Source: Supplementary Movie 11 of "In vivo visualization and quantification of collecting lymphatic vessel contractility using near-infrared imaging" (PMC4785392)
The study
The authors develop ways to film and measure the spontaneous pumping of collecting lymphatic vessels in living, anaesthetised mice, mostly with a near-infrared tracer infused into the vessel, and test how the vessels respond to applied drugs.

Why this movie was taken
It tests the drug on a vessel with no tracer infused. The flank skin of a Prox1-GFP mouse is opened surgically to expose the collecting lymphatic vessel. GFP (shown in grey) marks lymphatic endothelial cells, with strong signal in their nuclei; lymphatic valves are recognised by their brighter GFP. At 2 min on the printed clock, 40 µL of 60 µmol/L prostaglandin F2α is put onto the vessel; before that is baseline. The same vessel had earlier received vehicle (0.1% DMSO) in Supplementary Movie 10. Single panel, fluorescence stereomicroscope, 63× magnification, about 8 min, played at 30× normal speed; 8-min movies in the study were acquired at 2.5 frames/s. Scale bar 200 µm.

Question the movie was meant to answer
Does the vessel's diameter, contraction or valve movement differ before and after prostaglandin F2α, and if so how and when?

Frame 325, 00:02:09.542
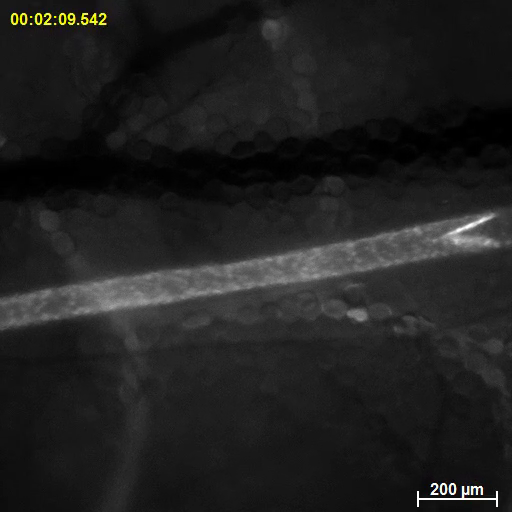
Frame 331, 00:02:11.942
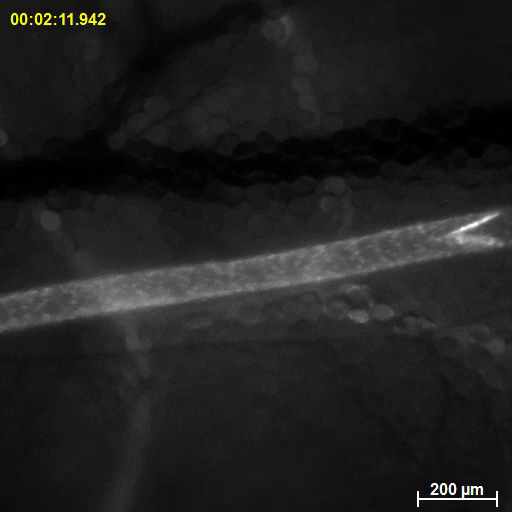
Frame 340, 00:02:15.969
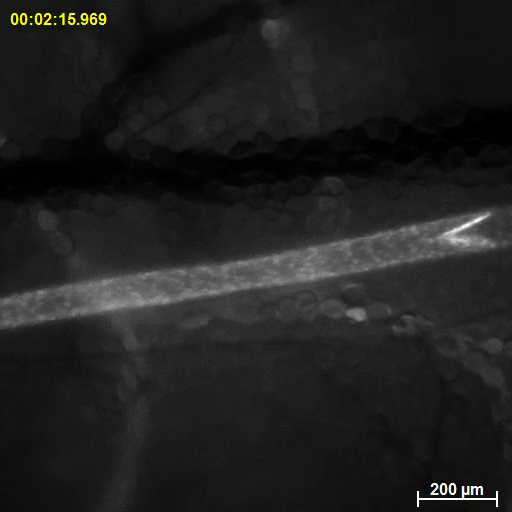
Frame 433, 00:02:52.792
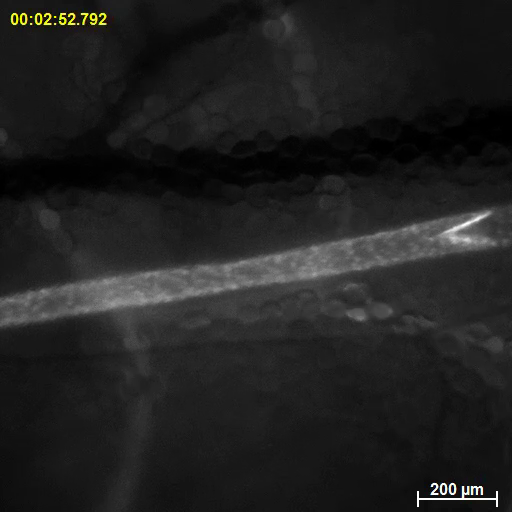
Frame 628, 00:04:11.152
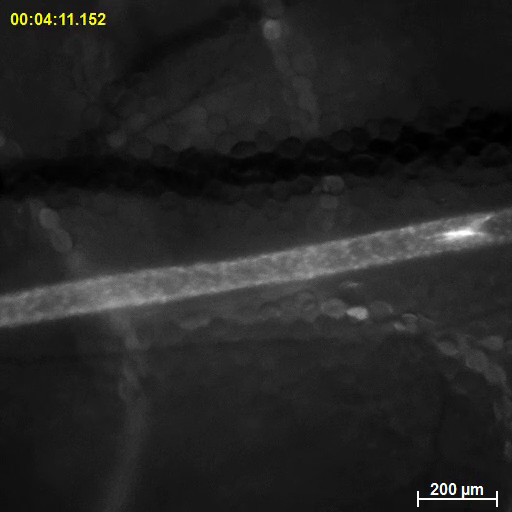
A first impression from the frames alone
Valve switches abruptly from one held shape to a two-state, switch-like behaviour, about a minute after the drug. Seen: the leaflets hold a V through more than 20 beats, before the drug and for a minute after it. At about 3:02, at the bottom of the deepest stroke so far, they fold into a central streak within a few frames. In the kymograph the V-to-streak edges are nearly vertical, like a switch, while tone changes gradually over about 90 s. Established: lymphatic valves are biased open, and they close at much lower adverse pressure when the vessel is narrow. Inference: a gradual rise in tone carried the valve across a threshold, so a contractile drug could turn a passive, always-open conduit into a valved pump. The held streak from 3:02 to 3:28, followed by repeated switching, also suggests hysteresis: closing and reopening may need different conditions.

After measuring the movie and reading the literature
Drug-constricted lymph vessel starts working its idle valve
In one mouse lymph vessel, about a minute after a constricting drug was added, a valve that had held one shape for some 20 beats began snapping between two shapes; the paper already reports this in one sentence, and why it happens cannot be told from this movie.

The tests that would decide the cause, pressure and flow across this valve and repeats with the drug, cannot be run on these files. What can be said concerns one valve in one vessel.

The observation is real. The leaflets keep a V through about 20 beats, including a minute after prostaglandin F2α. At about 3:02 they fold to a streak within one or two decoded frames, at the deepest stroke so far. The streak lasts 26 s and 20 more closings follow, with few intermediate frames. The vessel meanwhile narrows gradually to two thirds. The jolt of the drop came a minute earlier, and the same valve under vehicle shows no streak in 593 usable frames. The same shapes alternate in the infused vessel of Movie 3 without the drug, so this is ordinary valve motion newly started.

The interpretation is only partly supported. A tone-assisted start agrees with measurements in isolated vessels, where narrower lymphatics need far less adverse pressure to close their valves (PMC12658363). A diameter threshold for each closing fails: 6 of 21 closings happen at or below the first closing diameter, 46 V frames are narrower than it, and in Movie 3 the streak accompanies a wide vessel. Hysteresis is not seen: closing and opening diameters are 29.6±2.1 and 30.8±1.8 px. A threshold for the first closing only rests on one event. The vessel was already beating, so 'passive conduit' is too strong.

I also tested whether opposed movements of the two sides decide the state. The width difference separates V from streak within the drug period (AUC 0.965; 0.64 at most after circular shifts). But it does not come first: it had crossed the cut in 1 of 21 closings 0.8 s before, and in 19 of 21 by 1.6 s after; and 99 of 144 baseline V frames fall on its streak side. It is more likely an effect of the switch or of leaflets near the image edge. I withdraw it as a cause.

The labels open and shut are about 80% secure. Leaflet shapes in Movie 3 and valve orientation in Movie 1 support them; the volume changes around switches would also fit the reverse.

The source paper states that PGF2α consistently activated valve function. Figures 1, 4 and 5 and the supplement contain no valve time course for this experiment. What is left is a measured delay and closing count for a reported and expected effect.

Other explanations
(1) Fixed diameter threshold. For: first fold at deepest trough so far. Against: 6 of 21 closings at or below that diameter; 46 V frames narrower than it; 135 of 223 streak frames wider than a mid-segment trough at which V had been held; in Movie 3 the streak goes with the wide vessel (left diameter AUC 0.04 for V, 7 closings). About 10% as sole cause. A threshold for first onset alone (1 event) is not excluded. (2) Hysteresis in diameter. For: one long first streak. Against: closing and opening means 29.6±2.1 and 30.8±1.8 px (21 and 20 events). About 10%. (3) Opposed diameter change on the two sides sets the state. For: AUC 0.965. Against: timing and baseline results above. About 8%. (4) View or focus change. Against: 41 reversible abrupt transitions, still surroundings, same shapes in Movie 3. About 5%. (5) Labels reversed (streak open). For: short side falls around 16 of 21 V-to-streak changes and rises around 18 of 20 reversals, with long side moving the other way on average. Against: gap and coapted shapes in Movie 3, valve arms facing the node in Movie 1. About 20%; overlaps with the other rivals. (6) Fluid drop alone. Against: vehicle, 0 of 593 frames.

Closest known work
Nearest: PMC4785392 (source, opened): same event, same movie, reported as valve activation; I add only the delay, 21-closing trace and the vehicle count. PMC12658363 (opened at passages): lymphatic valves close at <0.2 cmH2O below 40% of maximal diameter and need 10-20 fold more when distended; lymphatic tone lowers closing pressure; about 20% of cervical veins close only above a tone threshold. Same principle, but isolated vessels at controlled pressure, mainly veins. PMC8931217 (opened at passages): gating pressure depends on upstream pressure, leaflet length and diameters on both sides; isolated mouse lymphatics, no PGF2α in the passages read. PMC6650476 and PMC9997067 (abstracts only): valves open at rest; asynchronous valve opening in a model.

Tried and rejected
Rejected after testing: fixed diameter threshold for every closing (6 of 21), diameter hysteresis, and my own relative-diameter account (1 of 21 closings predicted; 99 of 144 baseline frames misplaced). That measure also reaches AUC 0.91 in Movie 3, but is no more causal there. With far instead of near segment the AUC falls to 0.85. The near segment was falling at 11 of 21 closings and 11 of 20 openings, so no fixed phase of the long segment's beat. Half-maximum short-side diameter failed before 200 s and was replaced, with a second edge measure (r=0.94). First Movie 10 crops missed the valve and dark frames gave nan; fixed in a check. Conduction direction not obtained (lag r=0.4). Flow direction in Movie 11 is inferred from valve orientation in Movie 1.

